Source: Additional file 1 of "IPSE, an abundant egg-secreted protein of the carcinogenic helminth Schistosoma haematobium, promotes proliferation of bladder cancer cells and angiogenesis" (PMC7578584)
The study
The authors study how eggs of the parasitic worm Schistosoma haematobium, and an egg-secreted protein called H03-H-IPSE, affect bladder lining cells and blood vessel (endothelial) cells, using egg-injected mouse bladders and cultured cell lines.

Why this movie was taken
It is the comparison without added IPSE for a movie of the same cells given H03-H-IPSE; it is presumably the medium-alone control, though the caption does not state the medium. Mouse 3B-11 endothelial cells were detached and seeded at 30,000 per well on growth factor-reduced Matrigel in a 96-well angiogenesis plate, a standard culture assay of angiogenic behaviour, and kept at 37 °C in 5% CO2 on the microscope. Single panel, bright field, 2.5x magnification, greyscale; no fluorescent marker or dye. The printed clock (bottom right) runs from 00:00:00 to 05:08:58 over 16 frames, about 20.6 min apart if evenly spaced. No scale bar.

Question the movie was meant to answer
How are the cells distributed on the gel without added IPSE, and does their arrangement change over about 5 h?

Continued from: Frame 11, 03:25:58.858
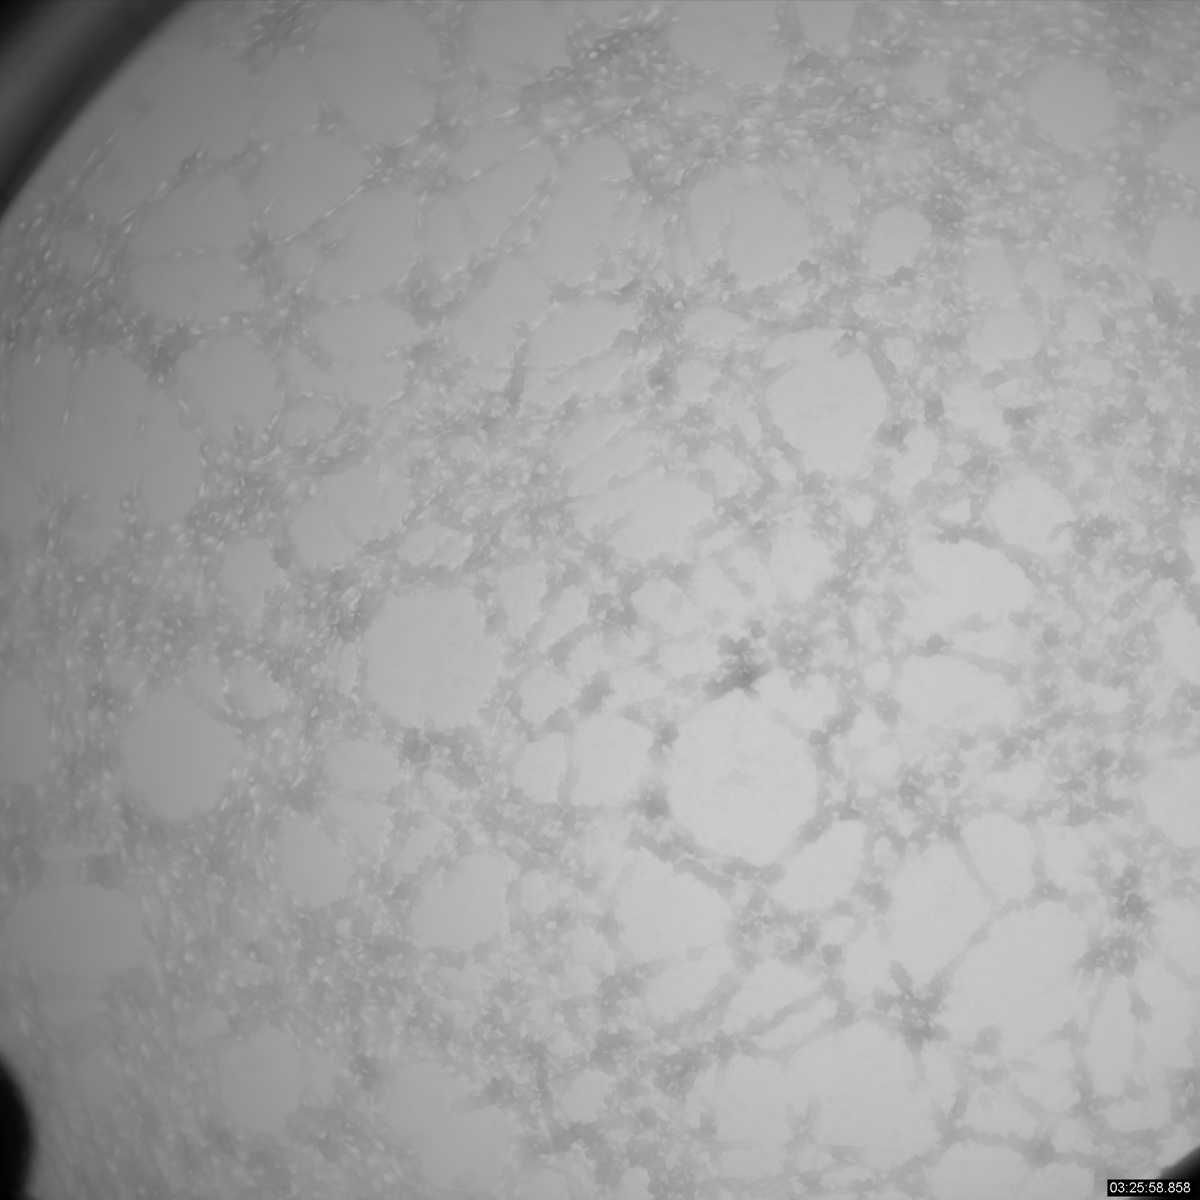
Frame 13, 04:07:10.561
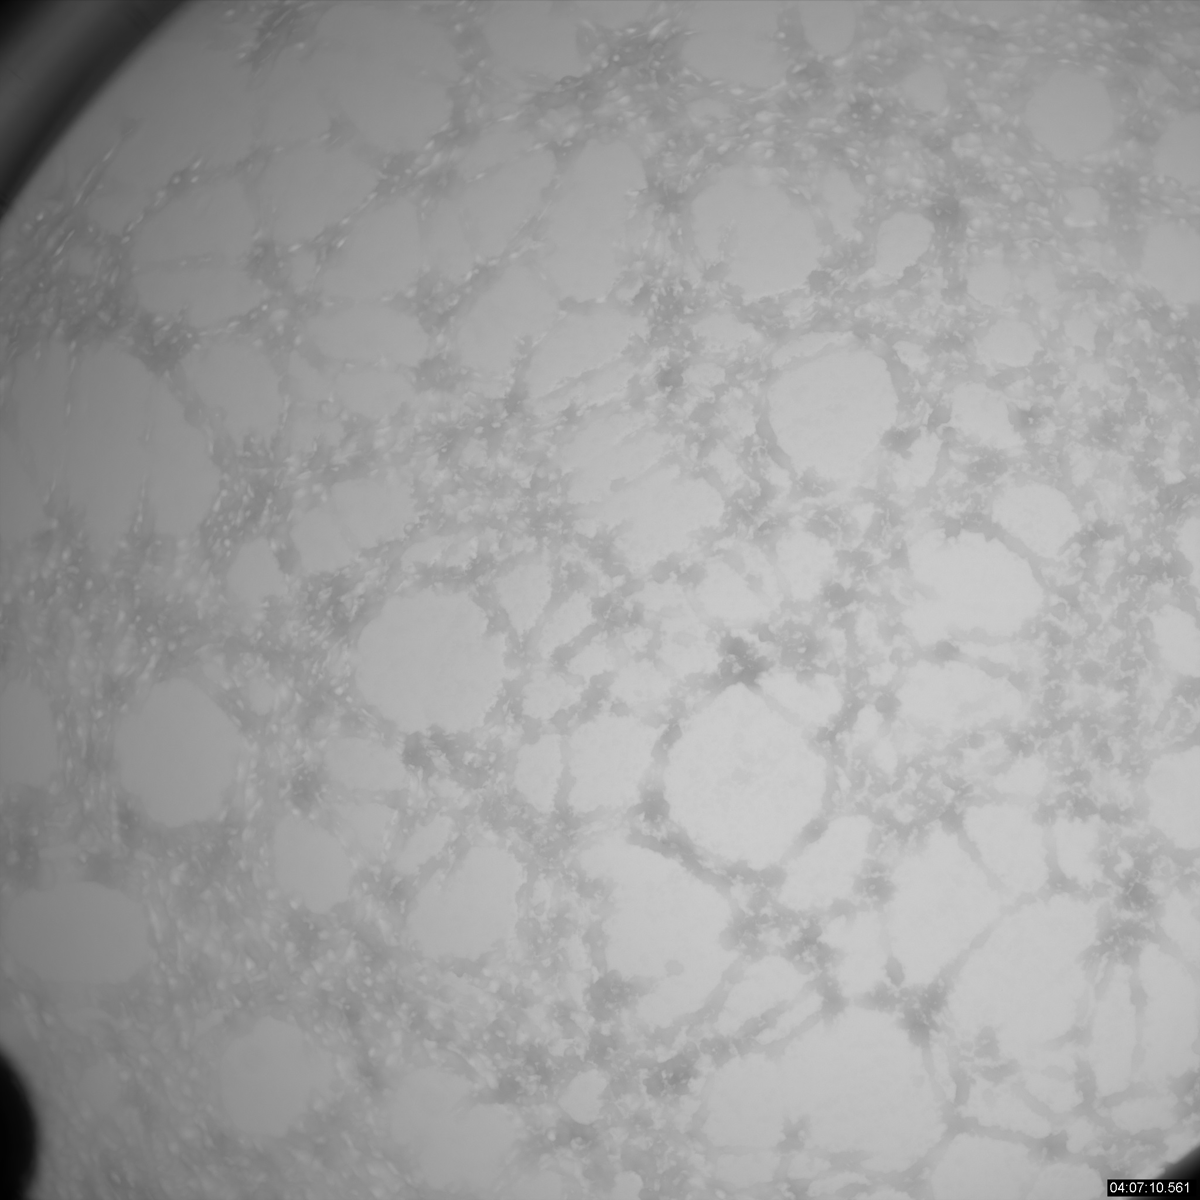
The endothelial cells keep their main cords but are still losing thin links: almost every major cord and junction from 41 minutes ago can be followed, while a few narrow partitions give way. Below and to the left of the central gap, a thin cord dividing two clearings has retracted, leaving a small stranded group of cells in one merged gap. Nearby, a little gap has opened into the larger clearing beside it, as the cells between them drew into a denser clump. In other cell types on Matrigel, long, narrow strands likewise break and retract, so that neighbouring holes merge (PMC6834294).

The large central gap widens by only about a tenth, whereas several neighbouring gaps lose their scalloped edges and become rounder as cells draw into their rims. The star-shaped cluster on the central gap's border becomes more compact, with shorter projections, and the second star-shaped node also condenses while its cords stay attached. Rounding on opposite sides of a gap fits cords under continuing tension, and compacting nodes suggest that cells pull together through junctions and contractile actin.

The thin, forked strand between large gaps persists, so even some narrow links still hold. Crowded patches of rounded cells remain beside the central gap and toward the wall. Without added IPSE, the mesh is slowly coarsening, with no general collapse.

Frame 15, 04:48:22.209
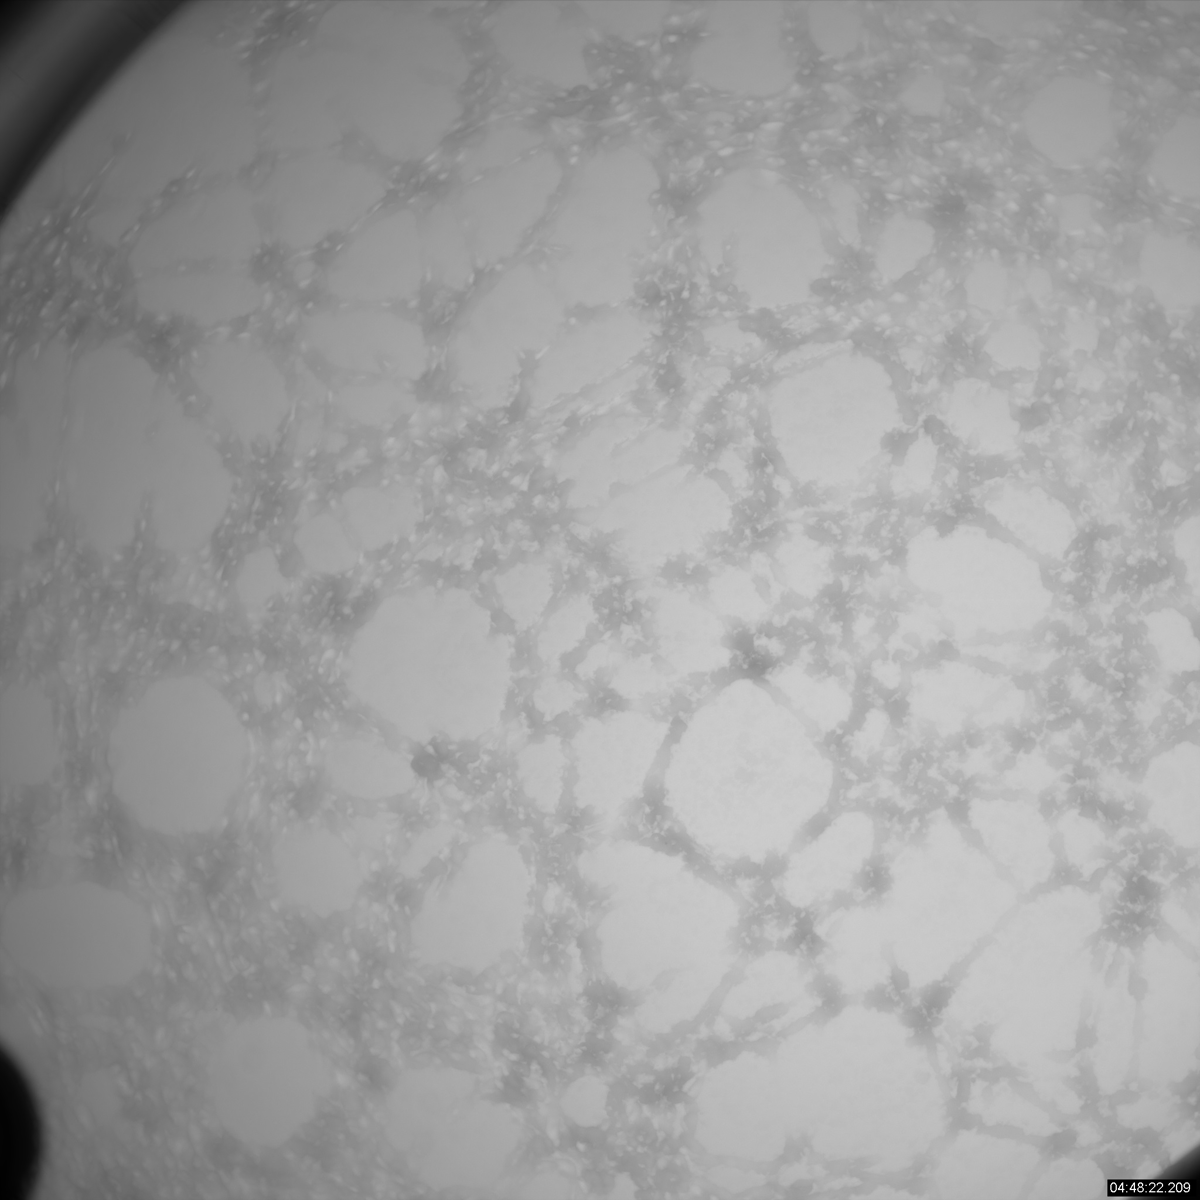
The endothelial cells keep coarsening a network that is otherwise stable: most cords and junctions persist, while cells gather into denser nodes and lose a few thin links. The pair of clumps beneath the large gap left of centre draws into a darker, more compact aggregate, and the node where several cords meet near the far edge also thickens.

Below the central gap, a small cluster loses the short strand it extended across open gel, so two neighbouring clearings become one. Those cells probably retracted into the cluster after the strand thinned or lost adhesion. Elsewhere the cord between two adjoining gaps becomes straighter, as expected under tension. The forked strand still holds, so pruning is selective.

The central gap hardly changes in size, whereas the gap left of centre gains more than a tenth in area, so growth has passed to other parts of the mesh. The crowded bands near the wall remain. Without added IPSE, the cells are still refining a lasting mesh; the lost links do not amount to general regression.

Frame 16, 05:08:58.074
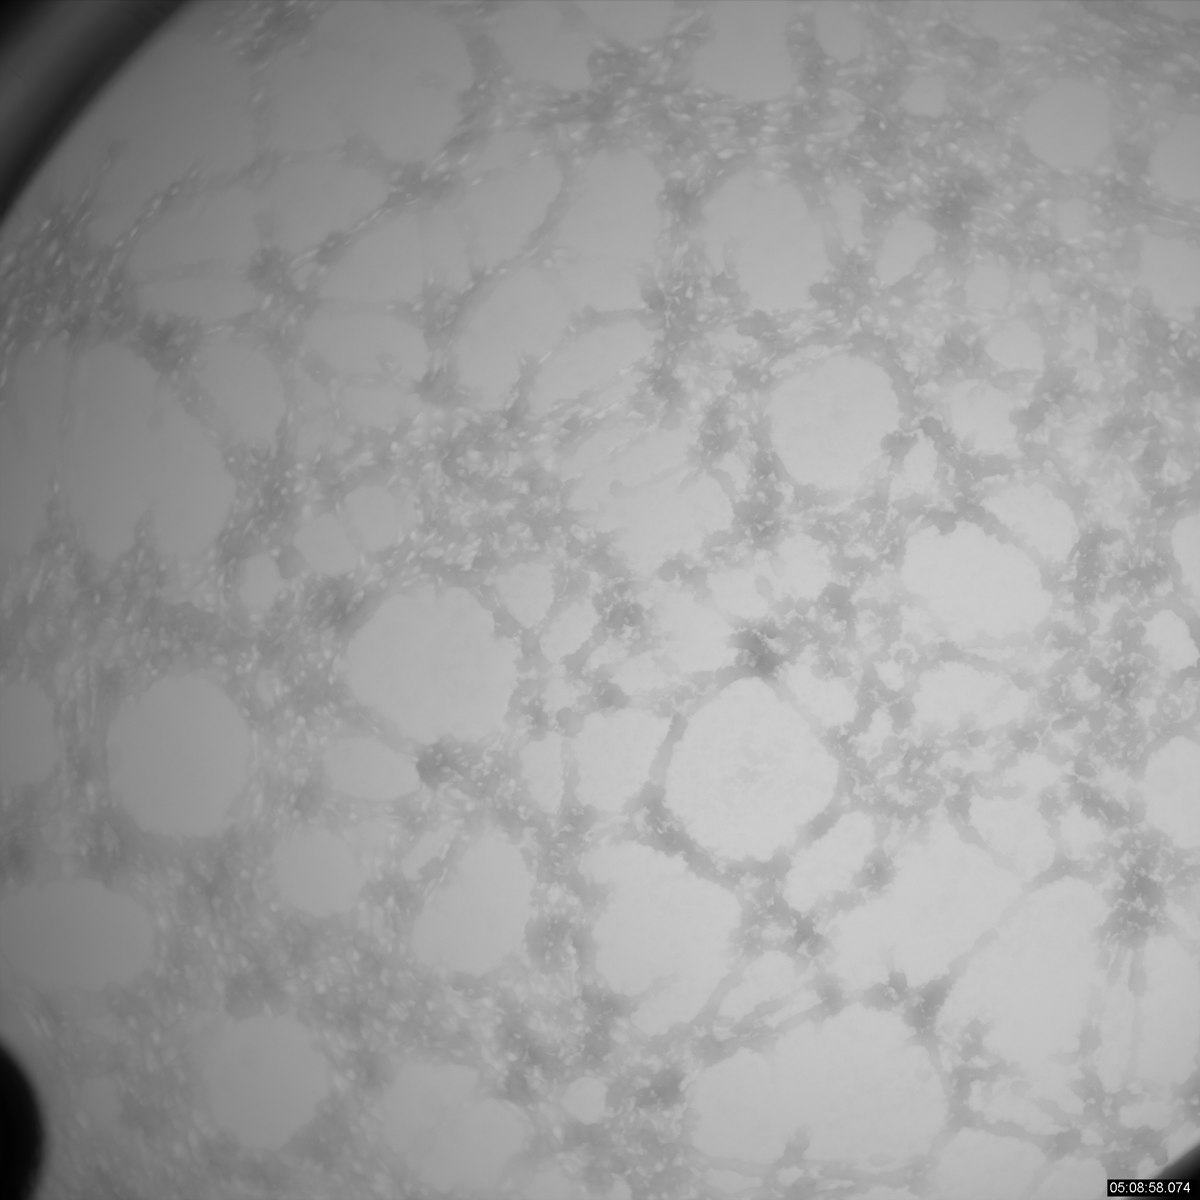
The endothelial cells end the recording still tightening a network whose main connections hold. Over these last 20 minutes, half the usual interval, I can follow nearly every major cord and junction, and no large gap clearly opens or merges. The central gap and the one left of centre widen slightly, with their rim cords intact. Beside the central gap's node, loosely grouped cells draw into darker, more compact clumps, leaving small clearings between them. This fits continued contraction through cell-cell contacts, although short-range migration could do the same.

The shorter interval accounts for some of the apparent calm, but the slowing is also real: the layer near the wall now creeps inward at less than half its early speed. It has not stopped, so a true plateau is not shown. Crowded, poorly resolved patches remain, and the mesh is still uneven.

Without added IPSE, then, dispersed cells form cords within about 1.5 hours, then mainly coarsen and selectively prune them, with no general regression by five hours. Whether IPSE changes this requires the matched movie.

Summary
The endothelial cells assemble themselves into a mesh by moving together. They probably grip the Matrigel through integrins and pull on it and on each other with actomyosin, although bright field shows no force or molecule. At 00:00 they are dispersed, with some small clumps. By 00:41 they form short chains, and by 01:22 cords enclose many nearly cell-free gaps. Until about 02:45 cells keep joining cords while hazy patches clear, and several early clumps become junctions.

The cells then coarsen the mesh. Between 02:45 and 05:09 the central gap grows by more than half in area and its left-hand neighbour by about 40%, rims become smoother, nodes condense, and several thin partitions retract so that gaps merge; the count of distinct gaps falls by about a third. Most major cords persist. Throughout, the outer layer also creeps toward the middle of the well, by about four cell diameters on average and eight in the fastest sector, slowing toward the end while the wall stays fixed. Faint texture on the floor of many gaps tends to move with the surrounding cells, which suggests the gel surface is carried along. This favours collective traction over cells simply crawling or following a chemical, though these may contribute. In other cell types on Matrigel, cells and matrix also move together, thin strands break and holes merge, with little role for proliferation (PMC6834294). Broad, crowded bands remain, especially near the wall, and no lumen or general regression is visible.

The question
Without added IPSE, the endothelial cells start scattered across the gel and end as cords and dense clusters around open gaps, so their arrangement changes strongly over 5 h. The movie answers this clearly for the area shown: compare 00:00 with 01:22 for network formation, then 02:45, 04:07 and 05:09 for coarsening. Organisation is uneven, and continuing change at 05:09 leaves the endpoint unknown. This single well, with no scale bar, gives neither typical variation nor any IPSE effect.

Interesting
1. Large gaps grow while some small partitions vanish. Cord tension may favour larger gaps (moderately sure): a contractile model of this assay predicts that bigger holes grow faster, and myosin II inhibition slowed hole growth in A431 carcinoma cells (PMC6834294). Cutting single cords with a laser and measuring recoil, or blebbistatin on these endothelial cells, would test it here.

2. Several early clumps remain recognisable, moving only about one to five cell diameters by 02:45, and some become nodes, so the initial cell distribution may set where junctions form (moderately sure). Tracking sparsely labelled cells, and comparing patterned with uniform seeding, would separate inherited clumps from later recruitment. Blocking VE-cadherin would test the role of endothelial contacts.

3. Cells near the wall keep broad bands, many drawn out along them, and move inward together, while central cells form narrower cords and shift less (pattern fairly sure). Gel contraction, local cell density, gel thickness or stiffness could cause this (cause unsure), and uneven focus exaggerates the contrast in appearance. Confocal imaging with fluorescent beads in the gel would measure thickness and strain; varying density in flat, even gels would separate these causes.

